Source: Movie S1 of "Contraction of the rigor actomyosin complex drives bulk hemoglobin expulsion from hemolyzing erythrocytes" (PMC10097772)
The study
The authors give isolated human red blood cells a single electric pulse that makes small pores in the membrane (electroporation), a treatment known to lead to hemolysis (release of hemoglobin). They follow the cells with high-speed video and ask how hemoglobin gets out.

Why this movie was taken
It is the overview recording of many cells in one field, before and after the pulse. Cells from healthy donors are suspended in isotonic sorbitol solution between two parallel steel electrodes 200 µm apart. The usual pulse is 3.5 kV/cm for 40 µs, at room temperature. No drug or added ATP is mentioned for this movie. It is transmitted-light imaging with no fluorescent marker; intact cells are visible because their contents refract light. Single panel. The printed clock runs from -0.66 s to 6.20 s over 105 frames (about 0.066 s per frame); zero is presumably the pulse. No scale bar is printed, and the electrodes are not labelled.

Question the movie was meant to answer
What happens to the shape, size, position and appearance of the cells after the pulse, and when?

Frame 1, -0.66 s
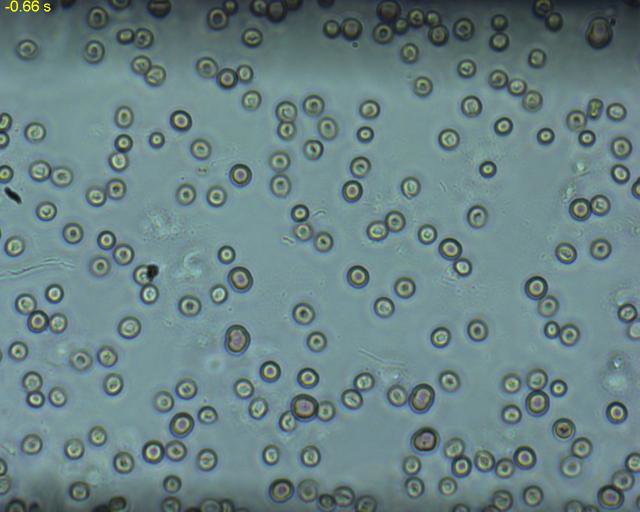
These are human red blood cells, which have no nucleus: each is a lipid membrane anchored to a spectrin-actin skeleton around a concentrated hemoglobin solution. The membrane normally holds hemoglobin in, and pumps and limited ion permeability keep water balanced against its osmotic pull. Isotonic sorbitol outside supplies that balance here, because sorbitol barely crosses an intact membrane.

The pulse should charge the membrane most strongly at the poles facing the electrodes, to well over a volt by a standard estimate, enough to open pores. Small pores would pass ions, water and perhaps sorbitol more readily than hemoglobin, so the trapped protein could draw in water. The experiment asks whether hemoglobin then seeps out, escapes after swelling and rupture, or leaves another way.

Before the pulse, the cells are intact: nearly all have sharp, refractile outlines, showing that their contents still differ optically from the medium. They lie singly or in small touching groups. Many show a distinct center, as expected for biconcave cells lying dimple-side down, though focus also affects this. The smallest dark-rimmed cells are probably more spherical, a shape change known in low-salt media. Broader, thick-rimmed cells and a few much larger ovals may be cells stacked face to face and seen end-on, or swollen or fused cells; one frame cannot tell. No hemolysis is evident.

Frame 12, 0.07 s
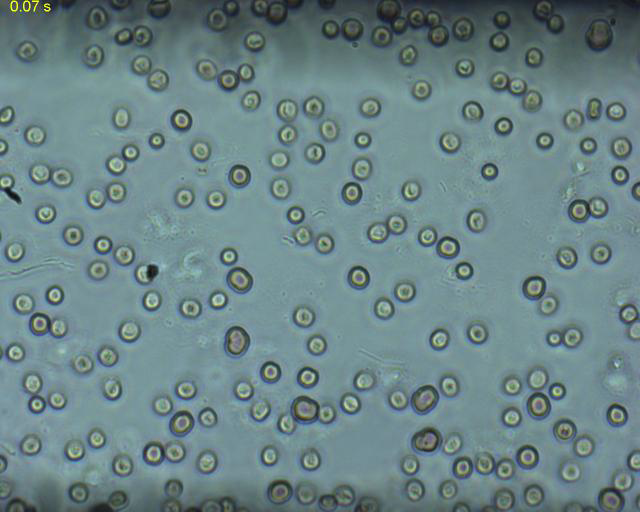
The pulse has disturbed the cells mechanically, but they have not visibly lost their hemoglobin. They hold their places through 0.00 s, when the pulse is marked; by 0.07 s cells across the field have shifted, typically by a tenth to a third of a diameter, and several touching pairs have separated. More than half share a component toward the lower electrode, strongest in mid-gap, and individual cells add their own directions. That abrupt onset fits the pulse rather than slow drift. A brief fluid jolt could give the shared part and electrical forces between cells the scatter, but this frame cannot separate them.

Shape has changed too. Many cells lose their central detail, and a few large ones become angular or two-lobed. The field can pull on the membrane and skeleton, and filling of the dimples may already have begun, though tilting and refocusing could produce part of this.

The pores should have opened during the 40 µs pulse, far faster than the camera resolves, but they cannot be seen here. The persistent refractile outlines argue against immediate, wholesale hemoglobin release. General swelling is not evident either: outlines are hardly wider, as expected if water entry driven by the trapped protein needs longer.

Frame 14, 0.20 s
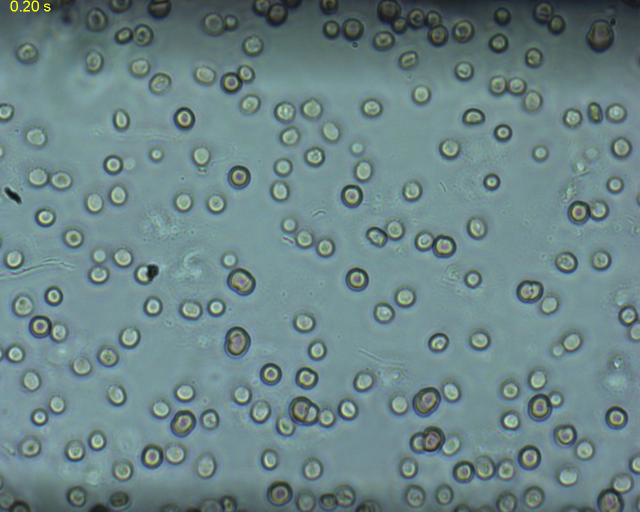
The smallest, roundest cells have begun to lose optical contrast, probably the first hemolysis in this field. Several were sharply dark-rimmed at 0.07 s; some pale by 0.13 s, and by 0.20 s a few are barely visible discs. Intact neighbours stay sharp and the paling cells do not obviously enlarge, so hemoglobin leaving a persistent membrane shell is likelier than disintegration; some defocus cannot be excluded.

A near-sphere has little spare membrane, so slight water entry would stretch it to rupture, which may explain why these go first; hemoglobin leaking through the pores themselves remains possible. Not every small cell has paled, so pore damage or prior volume probably varies.

Many broader cells keep their rims but lose central detail, as if water were filling their dimples, using spare membrane before tension rises.

Several large or thick-rimmed profiles begin sliding apart into overlapping cells, showing that they are stacks. A slower shared drift toward the lower electrode continues from the pulse and is already weakening.

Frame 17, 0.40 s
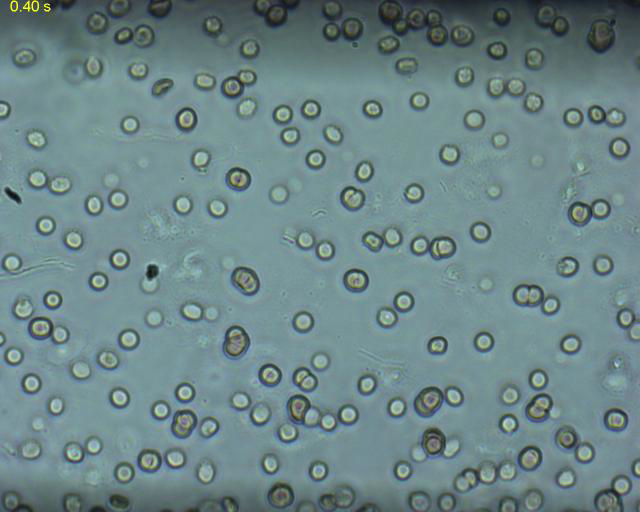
Hemolysis is spreading as cells run through the same steps at different times. One irregular, domed cell and one elongated cell have become smooth discs by 0.26 s, and both start paling by 0.40 s. That sequence supports the swelling route: membrane area is nearly fixed, so entering water probably uses up the spare surface until the cell is a sphere, then tension opens a larger hole. A sphere can look narrower than the original disc even though its volume has risen.

Each cell's loss is quick. One dark-rimmed cell at 0.20 s is a faint shell by 0.33 s, so most optical contrast goes within about 0.13 s while the shell persists. Some paling cells also shift much farther than their neighbours, one by more than a diameter, beyond the shared drift. A brief outflow of hemoglobin pushing the cell is a plausible guess; no jet is visible.

Many cells are still dark-rimmed, several stacks keep splitting, and one cell has turned or folded into a bean-shaped profile.

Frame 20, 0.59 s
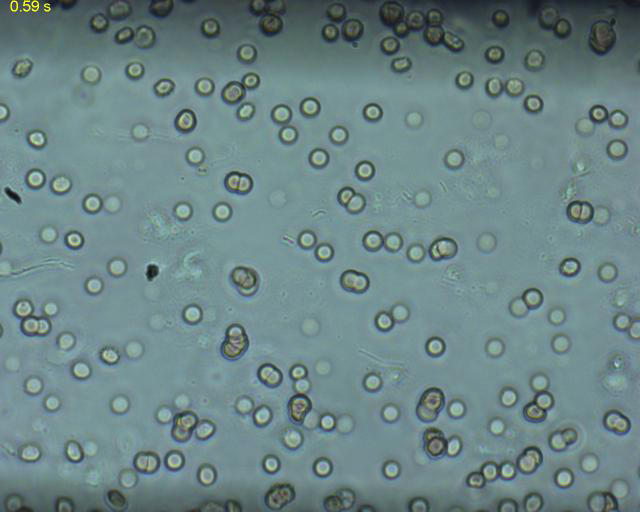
Hemolysis has become widespread: many cells that were dark-rimmed at 0.40 s are now pale discs, while others are still rounding up. Several irregular cells become smooth, sharp-rimmed discs, adding support for swelling toward a sphere before loss.

The loss looks progressive rather than instantaneous. Several isolated cells weaken by 0.46 s, pale markedly by 0.53 s and are fainter still at 0.59 s, keeping round outlines. Some therefore take about 0.2 s, longer than the 0.13 s example suggested. Hemoglobin probably drains through a limited opening, with hole size setting the rate.

In one touching pair, one member pales while the other stays dark, so timing seems to depend on each cell's reserve area or pore damage. One paling cell moves about a diameter while intact neighbours barely shift; recoil from outflow remains plausible, though unseen.

Stacks keep opening into side-by-side cells, probably because rounding removes the flat faces that held them together.

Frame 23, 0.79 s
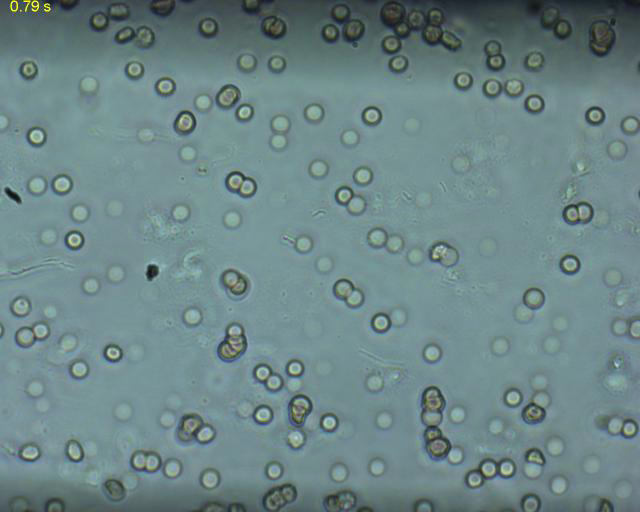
Most isolated cells in the open gap have now lost much of their hemoglobin, while stacked cells lag. Cells with firm rims at 0.59 s pale steadily through 0.79 s, keeping round outlines of similar size. That fits drainage through an opening in a shell that stays in one piece, rather than fragmentation.

Other cells are still at the swelling stage: a crumpled cell and several oval ones become smooth, sharp-rimmed discs. This suggests that spare membrane sets each cell's delay, although unequal pore damage could contribute.

The recoil idea gains support. Most cells that begin to run in this interval head toward the lower electrode, while intact neighbours stay in place, so a common current is unlikely. A run along the field axis would follow if the hole opens at the pole facing the other electrode, where pores should be dense. A few run sideways, and one cell leaves its stack partner and travels more than a diameter as its rim weakens; release from contact could add to that case. No jet is visible.

More stacks open into round cells, some with one partner paling first. Cells near the electrodes lag: about three quarters of the dark cell area remains there, against about half in the open gap. A weaker local field or shielding in the crowded clusters could explain this.

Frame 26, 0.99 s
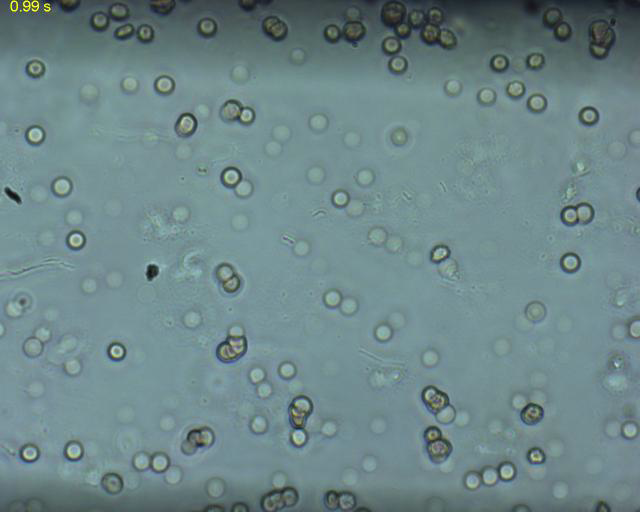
Hemolysis now takes most of the remaining single cells, and lagging cells are still feeding into it. One isolated cell beside a stack has a sharp rim at 0.79 s, weakens by 0.86 s and is a faint round shell by 0.99 s, matching the roughly 0.2 s drainage seen earlier. Meanwhile oval and crumpled cells become smooth discs, and an irregular cell at the end of a stack rounds up with a firm rim, consistent with water entry still using up spare membrane.

An isolated, dark-rimmed cell drifts well over a diameter as it pales. It touched no neighbour, so release from contact cannot explain this; recoil from escaping hemoglobin becomes more plausible, since intact cells around it now hold still, although no jet is visible.

Two cells in the shaded zone by one electrode also pale, so proximity to the electrode does not prevent lysis. It does go with delay: roughly 70% of the dark cell area survives there by 0.99 s, against about 30% in the open gap. A weaker field remains possible, but many of those cells sit in clusters, so contact could protect them too. Stacks in the gap also lag, often losing one member first.

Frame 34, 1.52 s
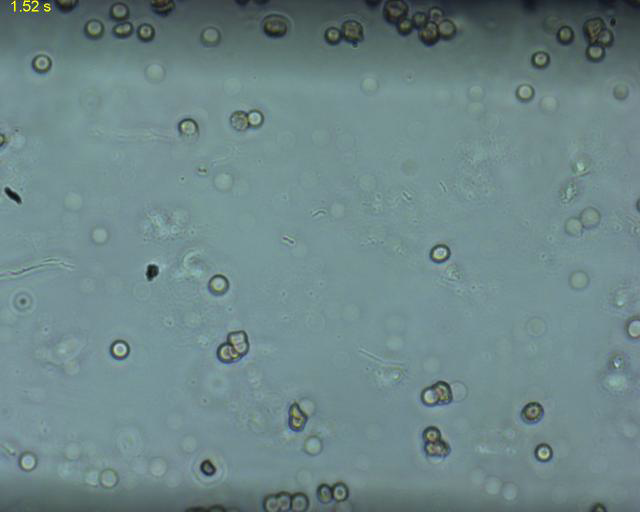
Hemolysis is nearly complete among the isolated cells, and it now empties stacks from their rounded members inward. One three-part stack loses its upper round cell by about 1.25 s and its lower one by 1.45 s, while the folded cell between them stays dark and pear-shaped. That fits delay set by unused membrane: a folded cell can still take up water without stretching.

A touching pair shows the same order, one member becoming a shell and then fading from view as its partner rounds into a sharp disc. A separate touching pair pales almost together between 1.06 and 1.45 s. One isolated cell near an electrode travels about two diameters as it pales, adding to the case for recoil, again without a visible jet.

Contact does not explain every delay: one small, round, isolated cell keeps its rim throughout, so pore damage or leak rate probably varies too. Older shells keep fading, through residual hemoglobin loss, defocus or both.

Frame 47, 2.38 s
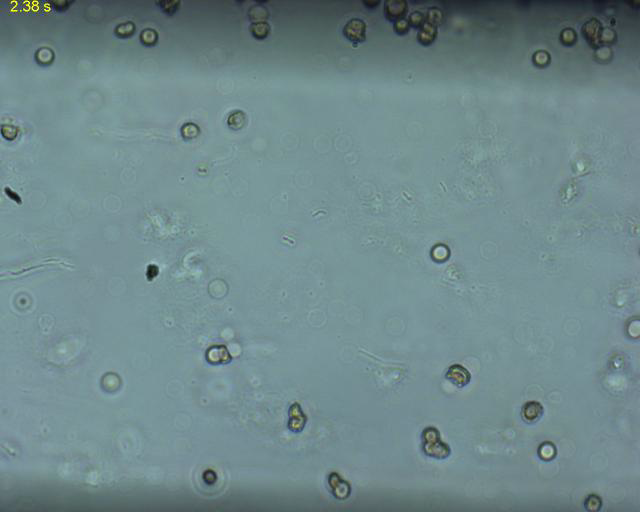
The late survivors now empty mostly one at a time, and they move very different distances while doing so. One isolated cell holds its rim to about 1.9 s, then fades over about half a second while moving only about a third of a diameter. Another keeps its rim and place until about 2.05 s, then pales markedly by 2.38 s while travelling about one and a half diameters toward the lower electrode. Both fade at similar rates, more slowly than the fastest early cells, so drainage speed alone does not set the run. If outflow pushes the cells, the first may have opened a hole pointing up or down, or more than one hole; that is a guess, and adhesion to the glass is another possibility.

Stacks continue emptying from their swollen members. In one, the box-shaped upper cell rounds up by 1.98 s, then it and its neighbour become shells by 2.38 s while the remaining pair stays dark and shifts away. In two others, the round partner empties but the folded or textured one keeps its contents; the pear-shaped cell barely changes, perhaps because its spare membrane still absorbs swelling.

Older ghosts persist as thin rings nearly matching the medium, so the membranes outlast most of their hemoglobin.

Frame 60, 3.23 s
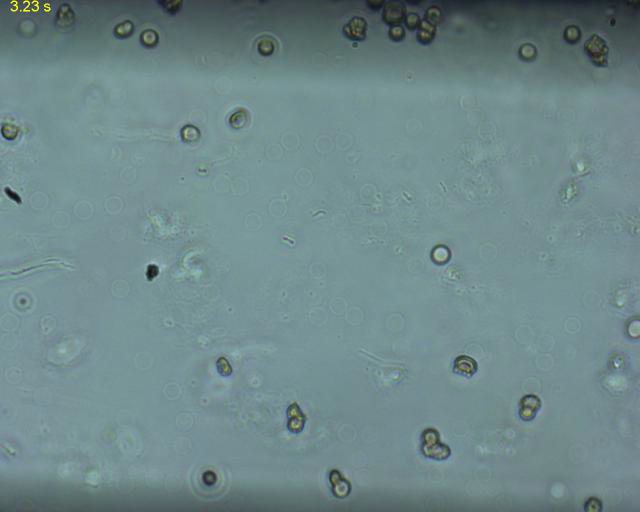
The last sharp-rimmed single cells keep rupturing, and two of them strengthen the recoil case. Both are isolated and nearly still to 2.71 s, then begin to move between 2.77 and 2.84 s while most of their contrast remains; about a third is gone by 2.97 s and most by 3.23 s. Motion and loss therefore start together, as outflow from a newly opened hole would predict. They travel roughly two diameters in opposite directions, each toward its nearer electrode, so one shared current cannot explain both. They keep moving to 3.23 s. Inertia is negligible at this scale, so outflow is probably still pushing them after most contrast is lost, though local flow could contribute. A third cell starts to shift and weaken by 3.23 s.

In one pair, the round member drains between 2.64 and 2.77 s and fades away, leaving its small oval partner dark. A compact textured cell proves to be a stack, opening into two overlapping cells. Folded, stacked and a few single round cells retain hemoglobin, so reserve membrane and pore damage both remain plausible causes of delay.

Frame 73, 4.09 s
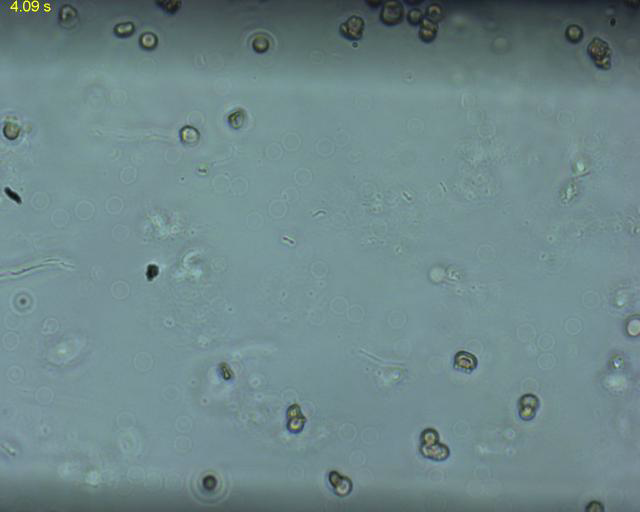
Three more round cells lose their hemoglobin, each on its own schedule, while folded and stacked cells hold on. The isolated cell in mid-gap keeps a firm rim and nearly fixed position until 3.70 s, then pales and moves almost one diameter by 4.09 s, toward the lower electrode. Its steps shorten as its contrast falls, as expected if membrane tension drives outflow and relaxes while the cell drains.

A round cell leaves the electrode-side cluster between 3.57 and 3.63 s and covers about one and a half diameters by 3.70 s with its rim still dark. It pales as it runs on, is faint by 3.83 s and almost lost from view by 3.96 s. It heads into the gap, so attraction to the nearer electrode cannot explain these movements generally. Recoil fits, perhaps aided by outflow against its neighbours, but no jet is visible. The cell already weakening at 3.23 s drains more gradually while drifting over a diameter.

The small oval survivor narrows, probably by turning edge-on, and one stacked pair resolves into rounder discs, consistent with continued slow swelling.

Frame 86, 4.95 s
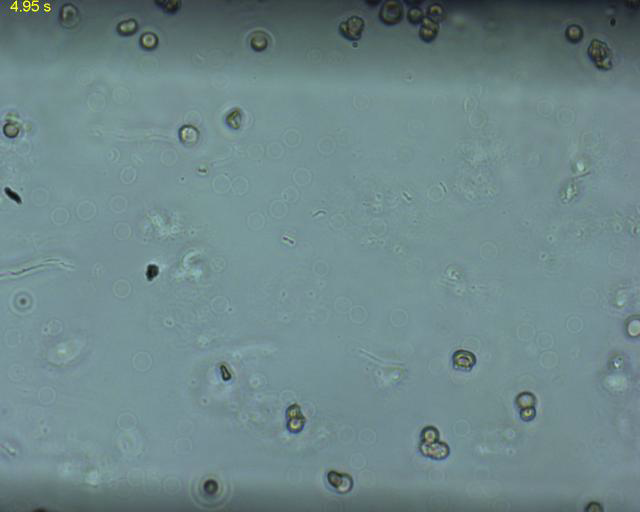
The population has slowed to a few survivors: no sharp-rimmed cell visibly ruptures in this interval, while cells that have already lysed finish emptying. The mid-gap cell that had been moving as it paled is now nearly still, yet its remaining contrast keeps fading until it is hardly distinguishable from the medium by about 4.7 s. That suggests two phases of release: an early, tension-driven outflow that moves the cell, then slower exchange, probably hemoglobin diffusing out through a hole that stays open. Loss of focus could contribute. A second pale shell near an electrode also fades.

One overlapping pair slides apart by about 4.5 s into two round, dark-rimmed cells joined end to end. That fits continued water entry before rupture, though turning could contribute. Other folded and two-lobed cells barely change, consistent with spare membrane or weaker pore leak delaying lysis.

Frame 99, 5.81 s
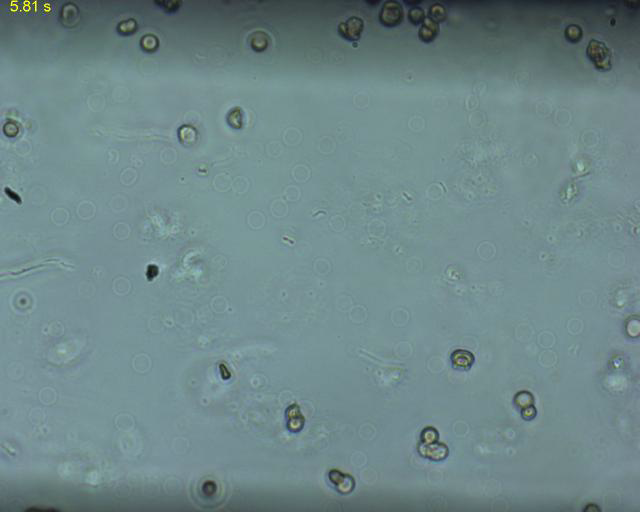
No cell visibly ruptures in this interval, so hemolysis has all but stopped, while some survivors continue to change shape slowly. The angular cell beside a pale shell in the upper gap fills out into a broader, smoother D-shaped profile by 5.81 s and keeps its dark rim. That fits water still entering and using up spare membrane, though turning could contribute. Near the lower electrode, a folded cell and its round partner overlap less and now read as two distinct cells. The end-to-end pair also pivots slightly at its contact, with both members still dark-rimmed.

Those two dark-rimmed round cells show that a circular outline alone does not mean imminent lysis: they may still have spare membrane, or their pores may have partly resealed. The wedge-shaped and cup-like survivors barely change, consistent with slow leak.

The ghosts remain closed-looking rings of nearly constant size and drift only slightly, without the directed runs seen during emptying. Their tension-driven outflow is probably finished, leaving shells that have not fragmented.

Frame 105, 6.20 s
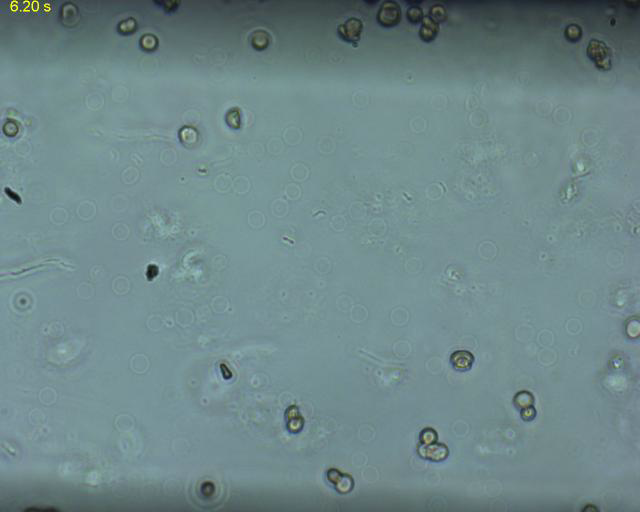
No further cell visibly ruptures before the recording ends, but some survivors are still slowly changing shape, so the process has slowed rather than clearly finished. The cup-like cell loses its boxy lower edge and becomes a smoother, rounder profile with a narrower central hollow by 6.20 s. That fits water still filling the cup and using up spare membrane, though some tilting is possible. A stacked cell with a pointed end becomes blunter, and the pair beside the lower electrode overlaps slightly less. All keep dark rims, so their hemoglobin is apparently still inside.

The angular, wedge-shaped and end-to-end round cells hardly change, consistent with slower leak or partial pore resealing. Ghosts remain whole, faint rings that drift only slightly. Overall, the movie supports delayed, cell-by-cell swelling and rupture. Emptying takes a few tenths of a second, shorter than the delay before it in all but the first cells to lyse; pores, membrane holes and hemoglobin jets are inferred, not seen.

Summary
Red cells hold concentrated hemoglobin inside a nearly inextensible membrane and skeleton, balanced here by external sorbitol. Electropores should break that balance: small solutes cross, hemoglobin stays trapped, and water follows it in.

Cells hold still until the pulse at 0.00 s. By 0.07 s many have shifted and some have changed shape, yet they keep their contrast. From 0.13-0.20 s the smallest, roundest cells pale. Through 0.40-0.99 s irregular and dimpled cells become smooth discs, then lose most of their contrast over about 0.13-0.5 s, many running toward the lower electrode as they do. Stacks come apart as their members round up. Dark profiles in the open gap fall from about 88 to 39 by 0.92 s and 16 by 1.52 s. Later lysis is sporadic until about 4.1 s, then none is visible, though some folded and stacked survivors keep changing shape to 6.20 s. Ghosts persist as faint, whole rings.

This fits delayed swelling, rupture and quick drainage. Volume, pores and holes were not measured or seen.

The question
The movie answers the visible part clearly. Position changes first, with small shifts by 0.07 s. Cells then round up, each at its own time, and pale from 0.13-0.20 s onward. Many paling cells move one to two diameters, and the motion starts while the rim is still mostly dark. By 6.20 s most are faint rings, with a few dark survivors.

Size is answered only partly: rim diameter stays within about 10% between the resting cell and the moment before paling, but a disc becoming a sphere can gain volume without widening. How hemoglobin leaves is also only partly answered. Rounding before loss and shells remaining afterward favor rupture over disintegration, but focus affects contrast and no opening is resolved.

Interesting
Cells run as they empty, and the runs have a direction. In the open gap, 35 of 43 tracked runs longer than half a diameter went toward the lower electrode and 3 toward the upper, while intact neighbours stayed put. I am fairly confident this is recoil from one dominant hole, often at the pole facing the upper electrode: a companion recording from this study (Movie S3) shows a plume leaving one side of a cell that moves the opposite way. The polarity is not labelled here, and other work finds that the leakier pole depends on pulse and dye [PMC5910485]. Reversing polarity should reverse the runs. With added ATP (Movie S4), eleven cells lose contrast almost in place, so running is not required for lysis.

Folded and stacked cells outlast most single cells, and cells near the electrodes outlast those in the gap: about 45% of their dark area remains at the end, against 8%. Spare membrane, shielding by neighbours or a weaker local field could each contribute. I am confident in the pattern, less so in the cause. Pre-swelling cells, or pulsing separated and stacked cells from one sample, would test this.

One cell nearly stops by 4.95 s yet has kept fading, suggesting fast outflow followed by diffusion through a lasting hole. Confidence is low because defocus could mimic it. Fluorescent dextrans of several sizes, added at set delays after lysis, would show whether and when holes reseal.

